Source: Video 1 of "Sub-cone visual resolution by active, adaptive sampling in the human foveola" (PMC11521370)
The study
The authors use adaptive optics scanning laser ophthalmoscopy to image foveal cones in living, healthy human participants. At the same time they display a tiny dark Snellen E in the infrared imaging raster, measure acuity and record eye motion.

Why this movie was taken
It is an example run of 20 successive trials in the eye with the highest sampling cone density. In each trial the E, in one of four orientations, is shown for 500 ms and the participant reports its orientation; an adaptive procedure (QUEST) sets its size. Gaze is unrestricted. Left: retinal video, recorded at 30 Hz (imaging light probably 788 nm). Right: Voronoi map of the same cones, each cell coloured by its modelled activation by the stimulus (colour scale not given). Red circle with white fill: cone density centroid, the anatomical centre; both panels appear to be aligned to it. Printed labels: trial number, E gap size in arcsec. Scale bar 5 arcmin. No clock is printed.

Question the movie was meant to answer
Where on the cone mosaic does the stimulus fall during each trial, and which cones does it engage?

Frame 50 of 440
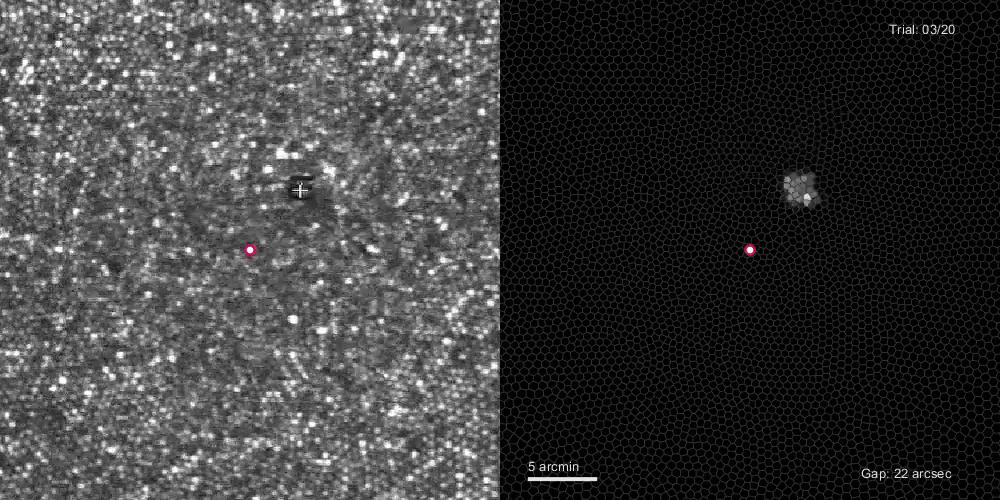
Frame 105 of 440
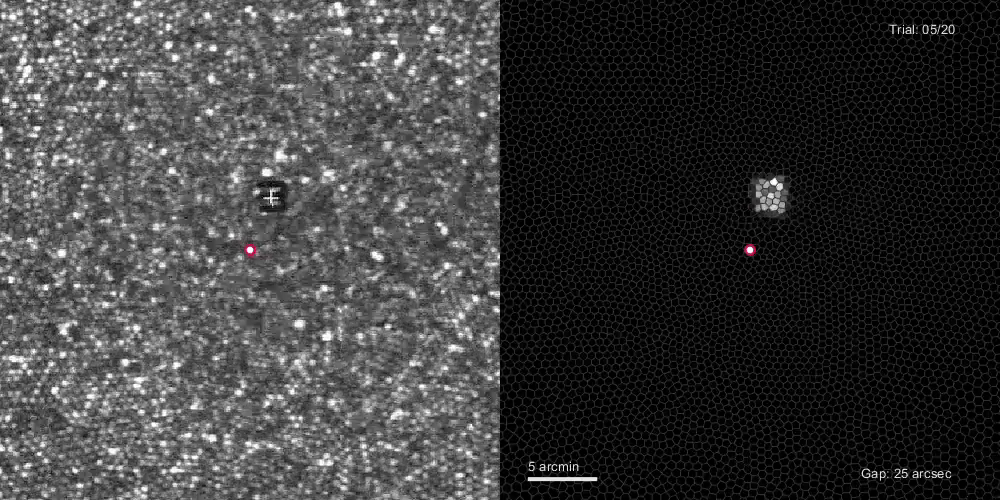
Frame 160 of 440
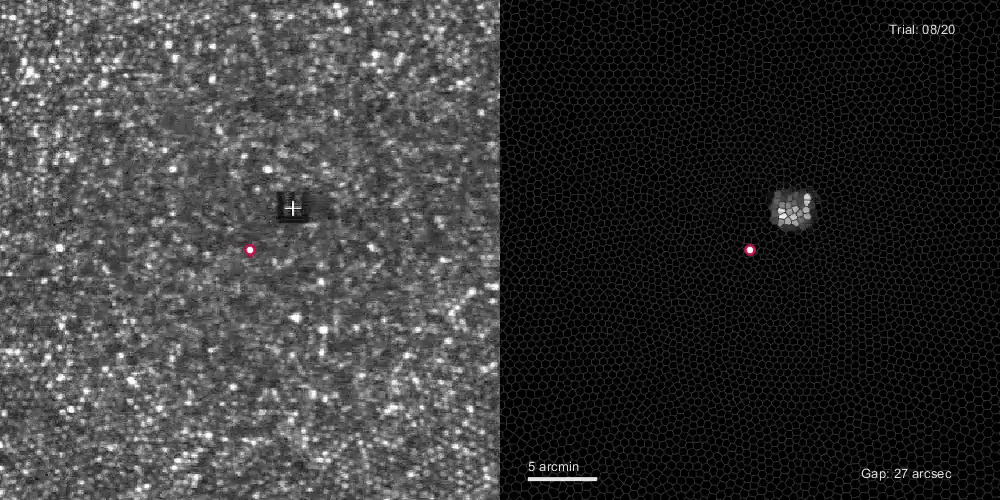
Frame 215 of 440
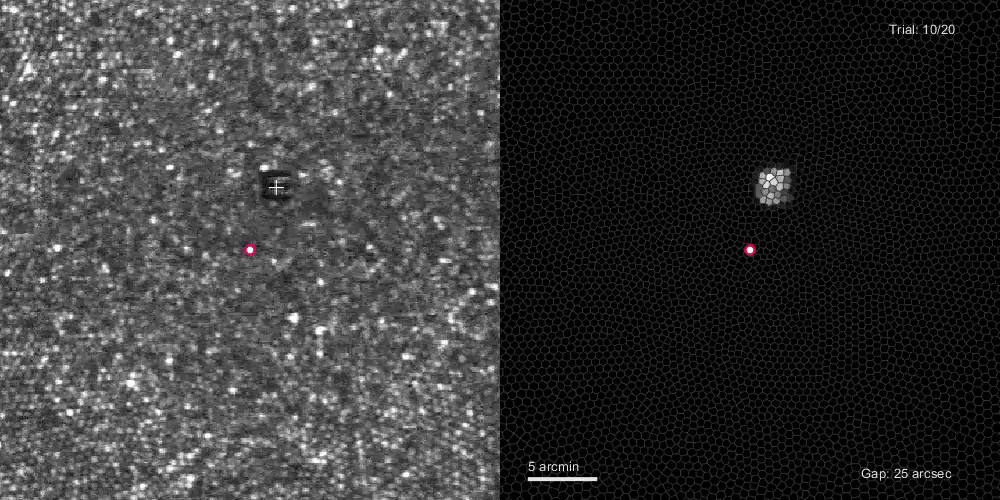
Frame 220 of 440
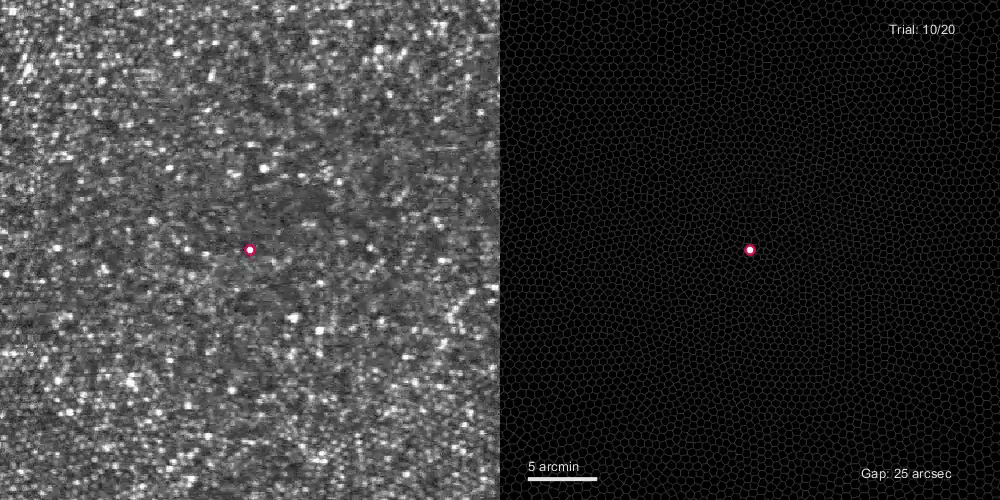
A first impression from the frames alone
Drift during the stimulus usually slides the letter toward denser cones, but stops short of the densest. Seen: by the earlier measurements, letters began on average 7.4 arcmin from the centroid and ended 5.6 arcmin from it, and in most trials the motion was slow with no saccade-sized step. Only trials 4 and 17 ended clearly farther out. Paths differ between trials (vertical, sideways, oblique), so a single fixed direction explains them poorly. Inference: slow eye motion may be partly steered by the letter toward a preferred locus that sits off the density peak. Random drift would not give a consistent inward bias, but settling after a gaze shift or a loose habitual direction could. Trial 1 also moved inward.

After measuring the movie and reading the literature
Slow eye drift carries letter toward densest cones
While a person looks at a tiny letter for half a second, slow eye drift usually moves its image toward the most tightly packed cones without reaching them, which is the published main result of the paper this movie comes from.

Two limits come first. No movie lacks the letter, so whether the letter causes the drift is untested; and the test that would show steering in Video 1 failed.

The motion itself is there. Tracking the activation patch and, separately, the white cross, I find that 18 of 20 letters in Video 1 end nearer the cone density centroid, on average 7.4 to 5.5 arcmin. Trials 11 and 12 contain large gaze jumps, before which slow motion went outward. Without them 16 of 18 move inward. The median end point is 4 arcmin short of the centroid.

The reader's argument against a fixed direction does not hold. Shuffling displacements among starting points reproduces the same approach (1.84 against 1.82 arcmin, p = 0.47), whichever tracker is used and whichever trial is left out. Most letters began above and to the right, so a habitual drift down and left would suffice. End points are also more spread than starts (6.1 against 4.2 arcmin2), which speaks against homing on one locus.

Video 2, one run from another eye, differs. There 16 of 19 saccade-free trials move inward (17 with the cross tracker), the approach far exceeds shuffling (3.05 against 0.69 arcmin, 0 of 10,000), and end points gather (13.7 to 8.1 arcmin2). Inward speed steps up about 100 ms after onset in 14 of 15 far-start trials, surviving correction for searching all times. Video 1 shows no such step (9 of 18, corrected p = 0.14). Return from a noisy start to any fixed locus would give the same dependence, so cone density as the goal is not shown here. Raster edges, readable in nine trials, show some eyes steady before the letter and others already moving.

The source paper reports the finding centrally. Figure 4 is titled with it: 49% of 2739 drift episodes point within 45 degrees of the centroid, convergence is 12% at the median, and about 30% of the possible sampling gain is used. Its supplements plot every eye, direction against time, and comparison loci. Its Discussion proposes feedback with about 100 ms lag, and it notes that single eyes favour one or two quadrants. The centroid is reproducible to half an arcmin.

Other work supports the rival of settling: drift toward the preferred locus beginning before an anticipated stimulus, and downward drift after saccades that land high.

What I did not find in print is a per-eye shuffle test and a curve of inward speed. These are refinements from one run in each of two eyes. The finding is real, and it is the paper's own conclusion.

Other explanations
1) Habitual fixed drift direction. For: accounts for the whole Video 1 approach (18 trials); the paper says individual eyes mostly drift into one or two quadrants. Against: fails in Video 2 (19 trials). About 55% for Video 1 alone, 10% as the whole story. 2) Settling begun before the letter (anticipation, or return after saccade overshoot). For: raster edges move before onset in Video 1 trials 11-12 (15 to 23 and 16 to 30 px, continuing outward afterwards) and Video 2 trial 2 (98 to 72 px). PMC8556553 reports saccades landing above the PRL then downward drift; PMC12247686 reports drift starting before the stimulus. Against: Video 1 trial 1 and Video 2 trial 12 edges are nearly level before onset and move strongly after; the Video 2 speed step follows onset. Edges are readable in only nine trials, one axis each, chosen by gaze position. About 20% alone. 3) Return from noisy starts to any fixed locus gives the same start-dependence, so steering by cone density as such is not shown. 4) Unbiased random drift: contradicted by 16/18 and 16/19 inward. 5) Tracking artefact (<3%): two panels agree; edge-to-letter correlation has absolute value 0.62-0.99 in the eight trials measurable.

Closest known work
Nearest: PMC11521370 (opened), the source: same movie, same claim, 32 eyes; nothing of the reader's finding is left as new. PMC12247686 (opened, passages): drift toward the PRL, lessening CDC distance, starting before an anticipated stimulus; different task, favours PRL over CDC. PMC8556553 (opened, passages): drift brings gaze down toward the PRL after upward-landing saccades; sustained fixation. PMC12922710 (opened, passages): displacement toward denser cones went with better acuity; centroid of seeing cones 1-7.2 arcmin off centre. PMC7442486 (opened, passages): stimulus-driven drift in macaques at 60-80 ms, mainly upward, not explained by starting position. PMC8525830 (abstract opening only): PRL rarely at peak density. What remains is only a velocity curve and a shuffle test on one run per eye.

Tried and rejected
Gaze in no-letter frames from raster-fixed brightness: failed its positive control (median error 40-172 px against known letter positions); discarded. Raster edges readable in nine trials, one axis each. Attraction-point regression in Video 1 gave an implausible fixed point (x = 11.5 arcmin) without saccade trials. A stimulus-timed speed rise in Video 1: an uncorrected early-to-middle contrast gave p = 0.03 (13 of 18 trials), but intervals 1-3 against 4-6 gave p = 0.32 and the corrected search p = 0.14; rejected. End points gathering in Video 1: rejected, spread grows 4.2 to 6.1 arcmin2 (it shrinks 13.7 to 8.1 in Video 2). The deposited trajectories were not available offline.

